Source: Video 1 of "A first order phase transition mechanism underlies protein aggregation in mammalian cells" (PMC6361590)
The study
The authors use super-resolution imaging of fixed cells and lattice light-sheet imaging of living cells to study the early steps of protein aggregate formation, and what controls aggregate size.

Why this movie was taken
It follows individual aggregates over time in living cells, which fixed-cell snapshots cannot do. The cells express Synphilin1, a tracer of misfolded-protein aggregates, fused to Dendra2, imaged in its unconverted green state and shown in grey. The line is most likely MCF10A human breast epithelial cells; line and treatment are not stated for this movie, and no drug is mentioned. Spots can be smaller than the diffraction limit, so brightness, not apparent width, is the proxy for size. Images are probably maximum projections of stacks (0.3 µm steps), one volume per 15 s; printed clock 0 to 300 s. Left: wide view, scale bar 10 µm, with two boxes. Right: two enlarged views, apparently of those boxes; coloured arrows mark spots chosen by the authors. Fluorescence bleaches during imaging; whether this movie is bleach-corrected is not stated.

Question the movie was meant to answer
How do individual Synphilin1-labelled spots behave over several minutes in a living cell, in position, number and brightness?

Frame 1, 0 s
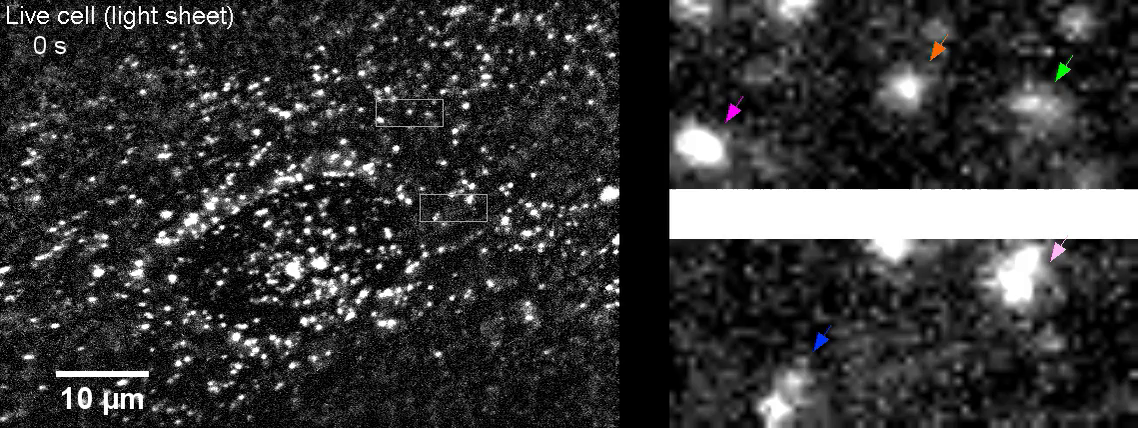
The cytoplasm of this living cell holds a dispersed population of hundreds of small aggregates, with no single dominant inclusion. Cells normally refold misfolded proteins with chaperones or degrade them through proteasomes and autophagy; what escapes can cluster. Synphilin1-Dendra2 joins these clusters, so a spot's brightness reports roughly how much tracer it has gathered. From other work, aggregates can grow by adding molecules from the soluble pool or by fusing, can shrink by losing or disassembling material, and can be carried by dynein toward a perinuclear aggresome.

The darker oval is probably the nucleus, with aggregates crowding along one edge. Those within its outline, including a bright central group, may lie above or below it, because a projection collapses depth.

Aggregate load already varies widely. In the upper enlargement, one marked aggregate is intense, one intermediate and one faint and diffuse, perhaps a small or loosely packed cluster. In the lower one, both marked sites look composite: two bright lobes touch at one, and a dim spot adjoins a brighter one at the other. These could be fusing, splitting or merely overlapping in depth. One time point cannot distinguish these, nor growth from dissolution; following each spot's brightness and neighbours can, allowing for bleaching, which would dim all spots together.

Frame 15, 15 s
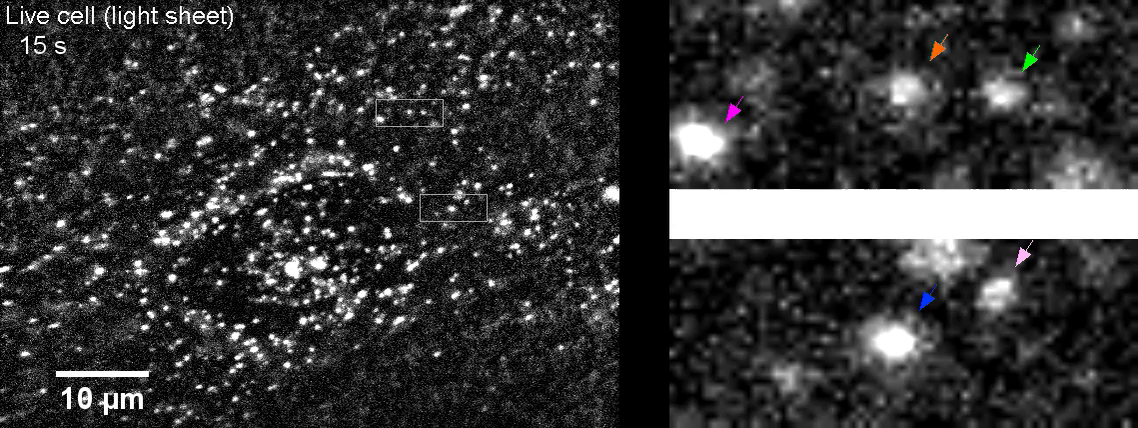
The aggregates are changing individually, some held in place while neighbours move within 15 s. In the upper enlargement, the intense and intermediate aggregates stay almost fixed, perhaps confined or tethered in crowded cytoplasm, while the faint one moves about half a micrometre toward the intermediate one and looks more compact.

In the lower enlargement, the authors' tracking puts one marked aggregate about 2 µm away, a net speed near 0.14 µm/s, and a dim spot remains near its old site. Intermittent motor transport or diffusion could explain this. The displacement points away from the nucleus, so it is not simple delivery to a perinuclear aggresome. However, an unmarked bright aggregate lay nearby, and a swap of identity is possible.

The two-lobed aggregate is now a single, much dimmer spot. Its bright neighbours argue against uniform bleaching; splitting, loss of material or separation of two overlapping aggregates all remain possible. Across the cell, the dispersed pattern is unchanged.

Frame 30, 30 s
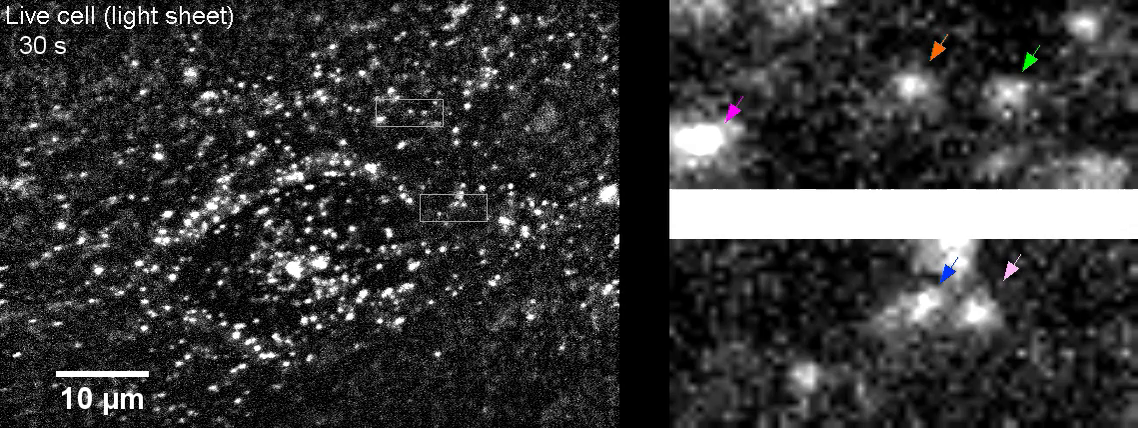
Aggregates in this cytoplasm can approach one another within seconds, and here two converge without merging. In the lower enlargement, the brighter marked aggregate shifts about 0.8 µm and the dimmer one about 0.5 µm toward it, cutting their separation from roughly 1.8 to 0.8 µm. Because they move in different directions, drift of the whole cell cannot explain it. Diffusion or short motor-driven steps could, and encounters like this are a precondition for fusion.

The brighter aggregate also loses much of its saturated core and becomes elongated, with a faint trail pointing back toward its former position, although its peak stays fairly high. It may be spreading, shedding or splitting, but movement during the stack could smear it. Its partner brightens slightly, so the change is not simple bleaching; transfer of material is only a guess, and a swap of identity is possible.

In the upper enlargement, the three aggregates keep their spacing. Two dim slightly, too little to call shrinkage, while the intense one stays saturated, which would hide modest growth.

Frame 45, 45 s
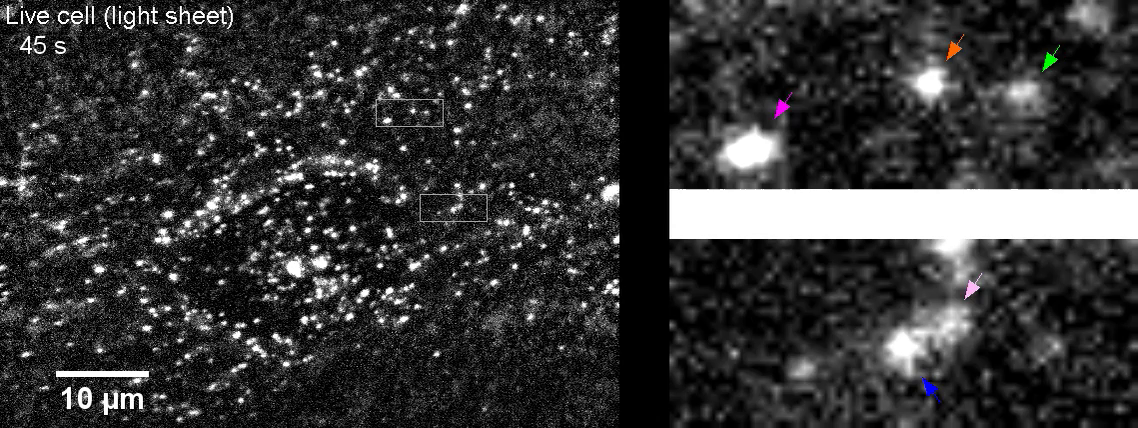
The aggregates stay in close encounter without resolving into one, and their brightness changes reverse. In the lower enlargement, the pair moves together, the previously elongated aggregate by about 0.7 µm and its partner by about 0.5 µm. Their separation stays near 0.8 µm, and signal now bridges them. The elongated one is compact and bright again, while its partner becomes dim and diffuse. Recovery this fast weakens the idea that the first had permanently shed material. Exchange through the contact is possible, but motion smear or swapped identities could look the same, so this is not yet evidence of fusion.

In the upper enlargement, all three aggregates shift the opposite way to the lower pair, suggesting local cytoplasmic flow or a shared moving scaffold rather than whole-cell drift. The intense one travels farthest, about 0.8 µm versus 0.2–0.3 µm, so it is not permanently tethered, and its distance to the intermediate aggregate falls from about 3.4 to 2.9 µm. The intermediate aggregate brightens while the faint one does not, which uniform bleaching cannot produce; clustering of tracer or orientation within the stack might.

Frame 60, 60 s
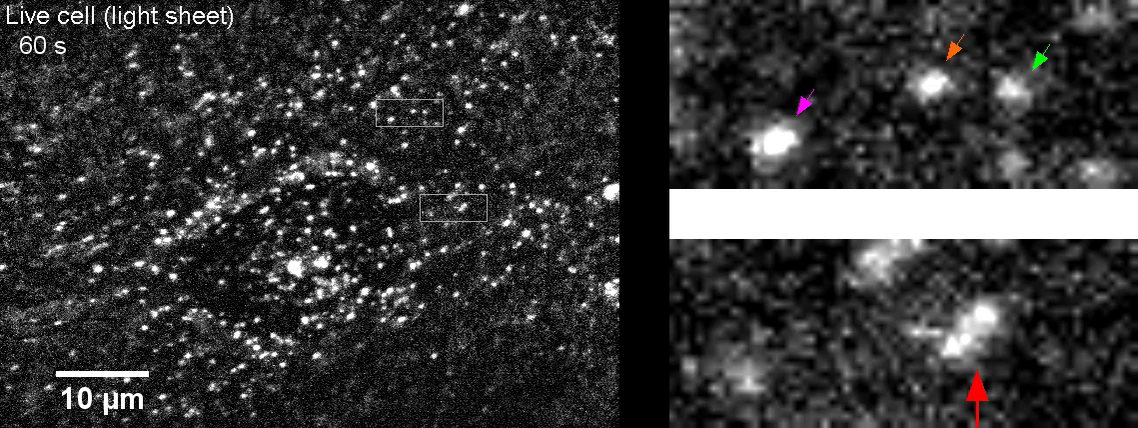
The close pair in the lower enlargement now forms one continuous aggregate, which the authors mark with a single arrow, so they probably read this as fusion. It has not rounded up: brighter regions at its two ends remain about 0.6 µm apart, only a little closer than before. The signal bridging them has strengthened, and the whole structure has moved roughly 0.7 µm. Moving as a unit fits physical attachment better than chance overlap, but overlap in depth is still possible. If the aggregates have joined, their keeping separate lobes suggests sticking, with little or slow mixing, rather than rapid liquid-like coalescence. Total signal is about a fifth lower than the pair's 15 s ago, so brightness does not yet support a full sum.

In the upper enlargement, the intense aggregate moves another 0.4 µm in nearly the same direction as before, closing to about 2.6 µm from the intermediate one. Two such steps look like a persistent approach, though random steps could do the same. Both of these aggregates appear dimmer, as bleaching, spreading or a shift in depth could produce. The faint one tightens and its peak rises slightly without a clear gain in total signal, which fits compaction better than growth.

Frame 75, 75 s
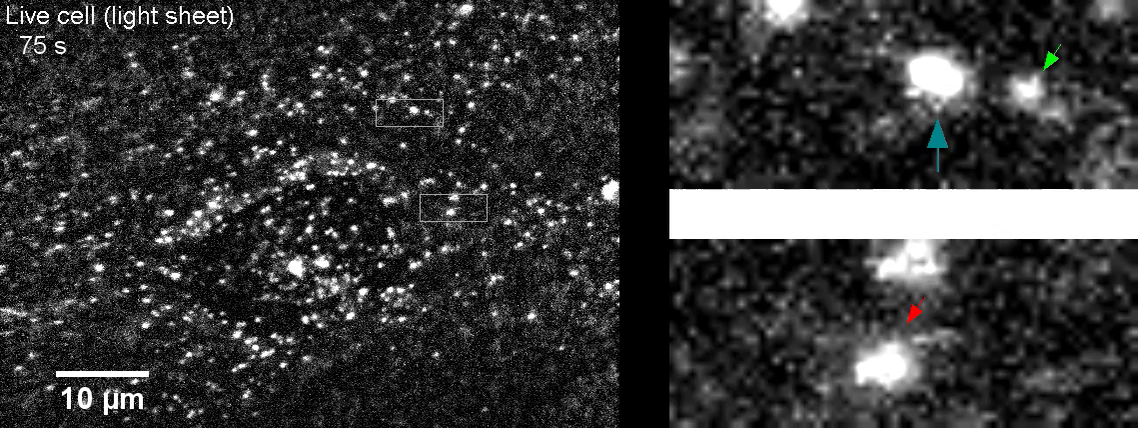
A second pair of aggregates has probably fused. In the upper enlargement, the intense aggregate has left its site and the intermediate one, which barely moved, is now much larger and brighter; the authors mark this with a single arrow, as they did for the lower pair. To reach it, the intense aggregate had to finish its approach by crossing about 2.5 µm within 15 s, at least 0.17 µm/s and far beyond its earlier steps of 0.8 µm or less. This favours a directed run, although polyglutamine clusters in other cells move mostly at random, with under 3% actively transported (PMC6322900). The contact itself fell between frames. A bright aggregate about 2 µm from the vacated site could be the missing one, but similar aggregates already lay just beyond that edge. The new body's displayed signal is at least the sum of its partners 15 s ago, as fusion predicts; saturation makes all of these lower bounds. The faint neighbour stays separate.

In the lower enlargement, the joined aggregate has travelled about 1.4 µm toward the nucleus as one bright body, and its total signal is back to about what the pair had at 45 s, strengthening the case for fusion. It is now more compact, with no clear lobes, which weakens my earlier suggestion of slow mixing, although rotation could hide them.

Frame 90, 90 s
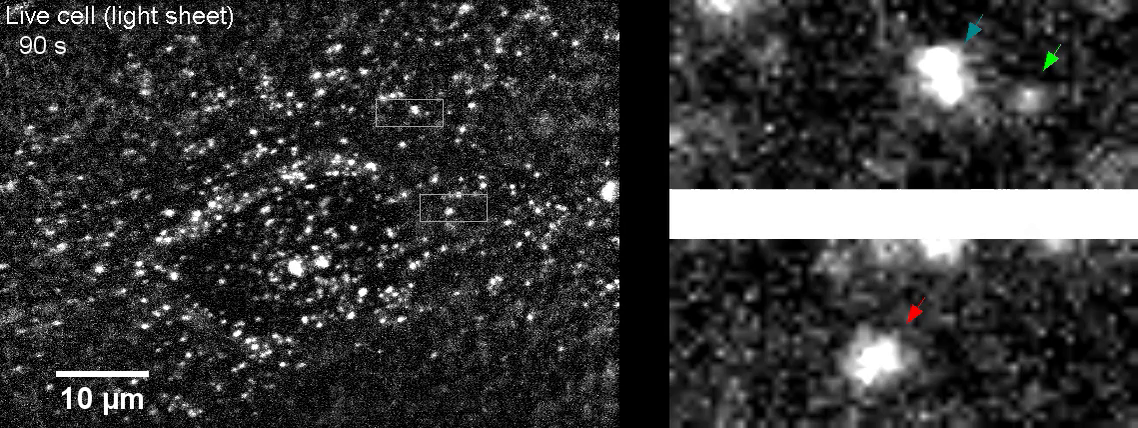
Both joined aggregates persist as units, which favours attachment over a passing encounter, but the upper one does not yet look blended. It now shows two bright lobes less than 0.5 µm apart, and its long axis has swung by roughly 45° in 15 s while its centre has barely moved. The simplest reading is two bodies stuck together and turning in place, with slow or no mixing, as expected of a solid-like or gel-like aggregate. Overlap in depth or the start of separation would look the same, and saturation still hides the true summed brightness.

The lower aggregate remains one compact, bright body 30 s after joining and shifts only about 0.2 µm, so its earlier run has paused, as intermittent transport or local confinement would allow. The faint upper neighbour dims clearly beside the still-bright pair. It may be losing tracer, but its brightness has risen and fallen before, so this is not yet dissolution. The cell-wide dispersed pattern is unchanged.

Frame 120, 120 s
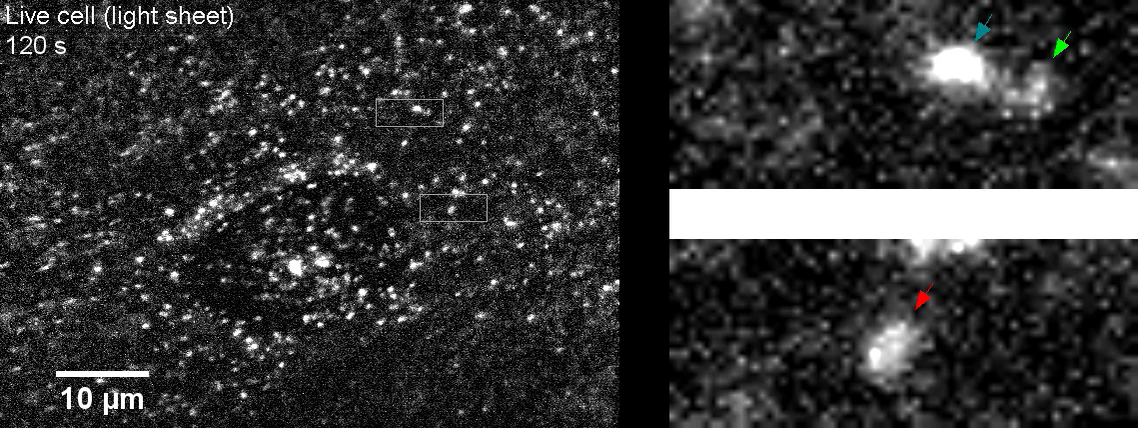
The joined aggregates stay together but diverge in appearance. The upper one contracts from two lobes into a single saturated oval by 105 s, then lies along a different axis at 120 s, with its centre shifting only about 0.3 µm. Staying in one piece for 45 s argues against brief overlap. Losing its lobes weakens my case for a solid-like pair that mixes slowly, though turning partly end-on, or saturation, could hide them.

The faint neighbour first stretches, then becomes a patchy cloud about 1 µm wide, with weak signal reaching toward the joined aggregate. Its total signal roughly doubles from the 90 s low, back to about its 75 s level, so it is not simply dissolving. Small clusters gathering there, material shared with the joined aggregate, or return into the imaged depth would fit better; motion during the stack could also smear it.

The lower aggregate dims progressively and becomes elongated while moving only about 0.25 µm. It loses about a third of its signal since 75 s, more than most persisting aggregates, so loosening, tracer loss or a depth change probably adds to bleaching. So its brightness does not currently support a lasting sum of two partners.

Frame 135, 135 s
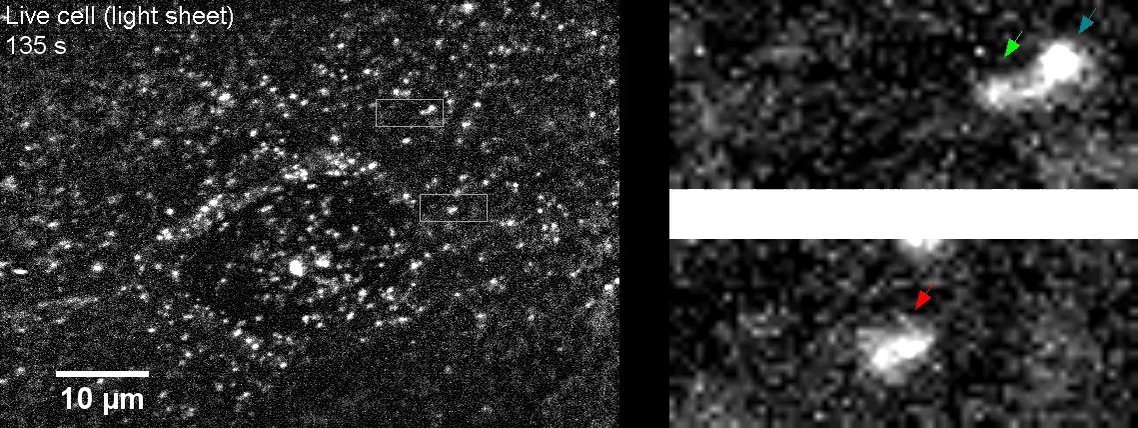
The joined upper aggregate and its faint neighbour have come into contact, or nearly so, and have changed sides. By the authors' arrows, the joined aggregate moves about 1.6 µm, at least 0.11 µm/s, ending its 60 s of near-stationary turning. The neighbour shifts about 0.5 µm the opposite way, becoming brighter and more compact, and a continuous bridge now links them. Their centres remain about 1.1 µm apart, so this could be a tethered pair swinging around, or a motor-driven run past the neighbour that draws material out behind it. Motion smear could also make a bridge, and the passage itself fell between frames. Either way, the patchy cloud at 120 s was not lasting dissolution.

The lower aggregate brightens again and lies along a new axis, shifting only about 0.1 µm. Bleaching cannot reverse, so its earlier dimming was probably not mainly bleaching or permanent tracer loss; rotation, loosening and recompaction, or tracer exchange would fit better.

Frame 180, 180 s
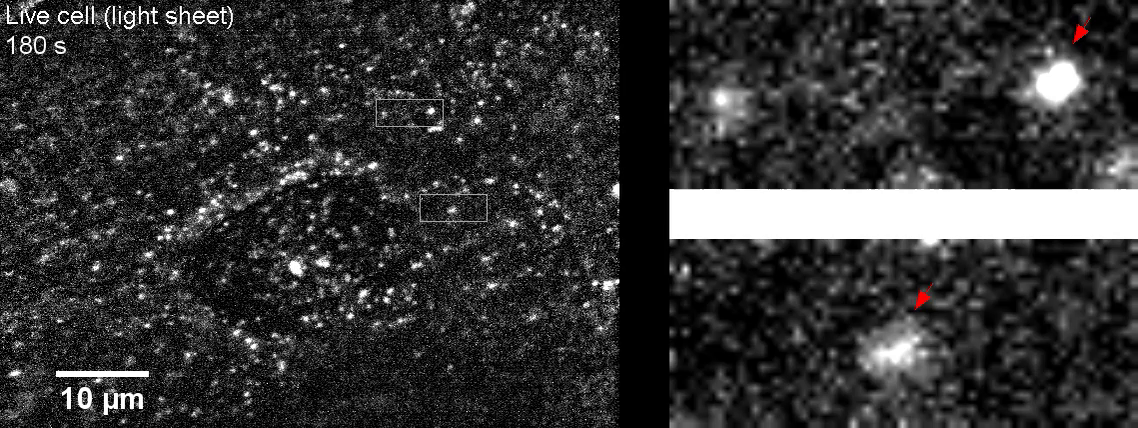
The faint neighbour appears to fuse with the already joined upper aggregate, making this probably a body built from three. By 150 s the neighbour's site, about 1.1 µm away, is empty, and a two-lobed aggregate lies where the larger partner was, with a faint trail pointing back along the former bridge. That favours a physical link at 135 s over motion smear, and suggests the smaller partner was drawn in or moved in. At 165 s a dimmer lobe projects from the far side, perhaps the neighbour swinging around. By 180 s one compact, saturated oval remains, but displayed signal also drops by about 20–30% in that last step, more than the general fading. So the lobe may have blended or turned end-on under the saturated core, or it may have detached or dispersed; rapid compaction cannot be claimed.

The lower aggregate stays in place and in one piece but dims overall. Many aggregates across the cell also look dimmer, so bleaching probably contributes, and tracer loss cannot be inferred. The cell keeps its dispersed population, so these mergers are local.

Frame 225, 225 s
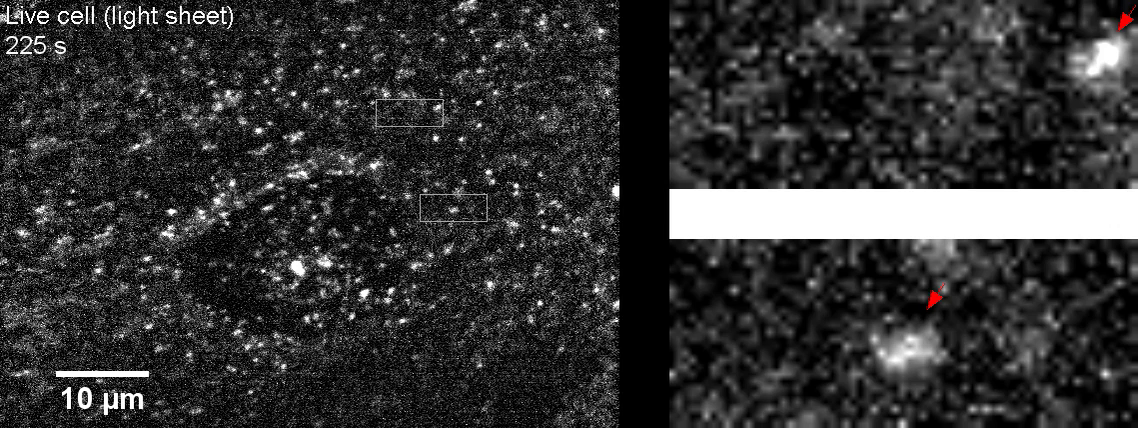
The joined upper aggregate keeps at least most of its material together while drifting slowly away from the nucleus, but its blending now looks incomplete. It moves about 0.8 µm in a steady direction over 45 s, near 0.02 µm/s. That is far slower than its earlier jumps, so passive carriage by cytoplasmic flow or a moving scaffold is more likely than a motor run. From 195 s a dim lobe trails its bright core, and by 225 s the two are partly distinct. The trailing lobe may be the third, faint partner, attached but unmixed, in which case the compact oval at 180 s was probably an end-on view. Loosening or shedding is also possible.

The lower aggregate holds its place, spreading into a diffuse cloud at 195 s, regaining a bright core at 210 s, then becoming two-lobed. This fits a loose, reorienting cluster better than steady dissolution. An unmarked aggregate about 5 µm from the upper one, in view since 150 s, fades and is gone by 210 s, through dispersal or leaving the imaged depth. General dimming, probably bleaching, limits any claim about tracer loss.

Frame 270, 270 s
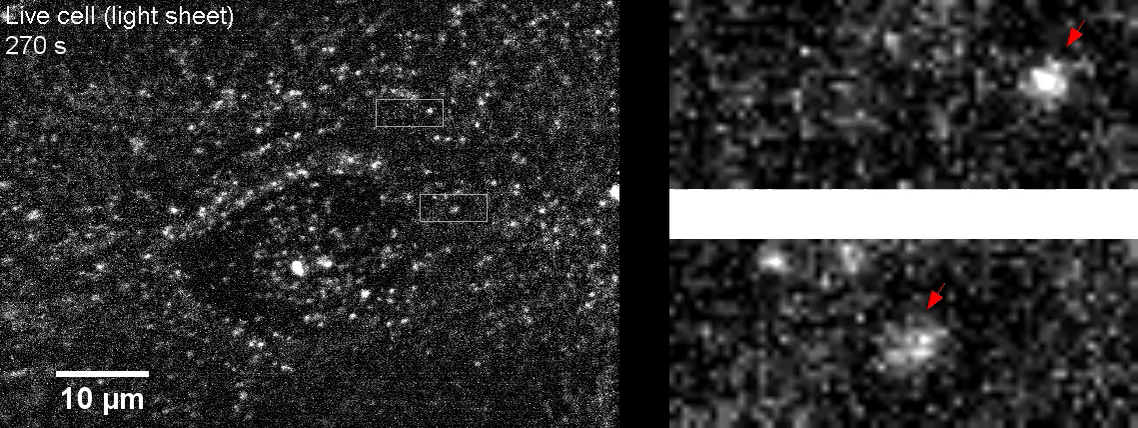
The joined upper aggregate reverses its drift but keeps a single core, moving about 1 µm back toward the nucleus over 45 s. It goes in uneven steps, about 0.3, 0.1 and 0.6 µm. The reversal weakens my idea of steady carriage by flow; confined wandering or short bidirectional transport fits at least as well. Its trailing lobe is no longer distinct at 240 s, when the whole body also becomes smaller and dimmer. The third partner may be blended in or hidden by rotation, or it may have been shed and dispersed; no departing spot is seen, but its absence at this contrast does not show that the partner stayed attached.

The lower aggregate barely leaves its site, losing its two lobes and becoming a dimmer, patchy cloud by 270 s. This again fits a loose cluster that rearranges, but bleaching and tracer loss cannot be separated. Two unmarked aggregates 2–2.5 µm away at 270 s probably moved into view or into the imaged depth. The cell retains its dispersed population, with no sign of collection into one perinuclear inclusion.

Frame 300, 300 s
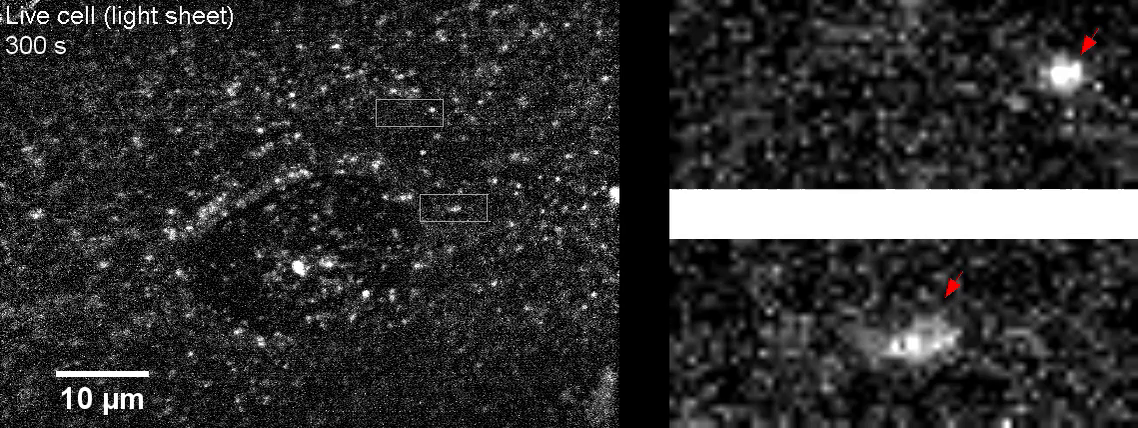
Both joined aggregates survive to the end of the movie, 225 s (upper) and 240 s (lower) after their first apparent fusions, so lasting attachment is now far likelier than chance overlap. The upper one stays compact, shifting only about 0.3 µm in small steps, but its saturated core has shrunk to about a quarter of its size just after joining. The upper body keeps roughly 40–50% and the lower roughly 60% of the displayed signal they had at 75 s. Persisting aggregates elsewhere keep about half over the same time, so bleaching explains most of the loss and neither clear growth nor clearance is shown.

The lower aggregate becomes hazier at 285 s, then by 300 s regains a bright, elongated core with a faint tail toward the nucleus, almost in place. Bleaching cannot reverse, so its cloud-like phase was not simply bleaching or progressive dissolution; internal rearrangement, reorientation or tracer exchange fits better. The two unmarked aggregates beside it lose their bright cores by 285 s, suggesting they were only passing through or dispersed.

Small aggregates can therefore probably grow by meeting and sticking locally, while the population remains dispersed. Any growth from soluble tracer remains untested.

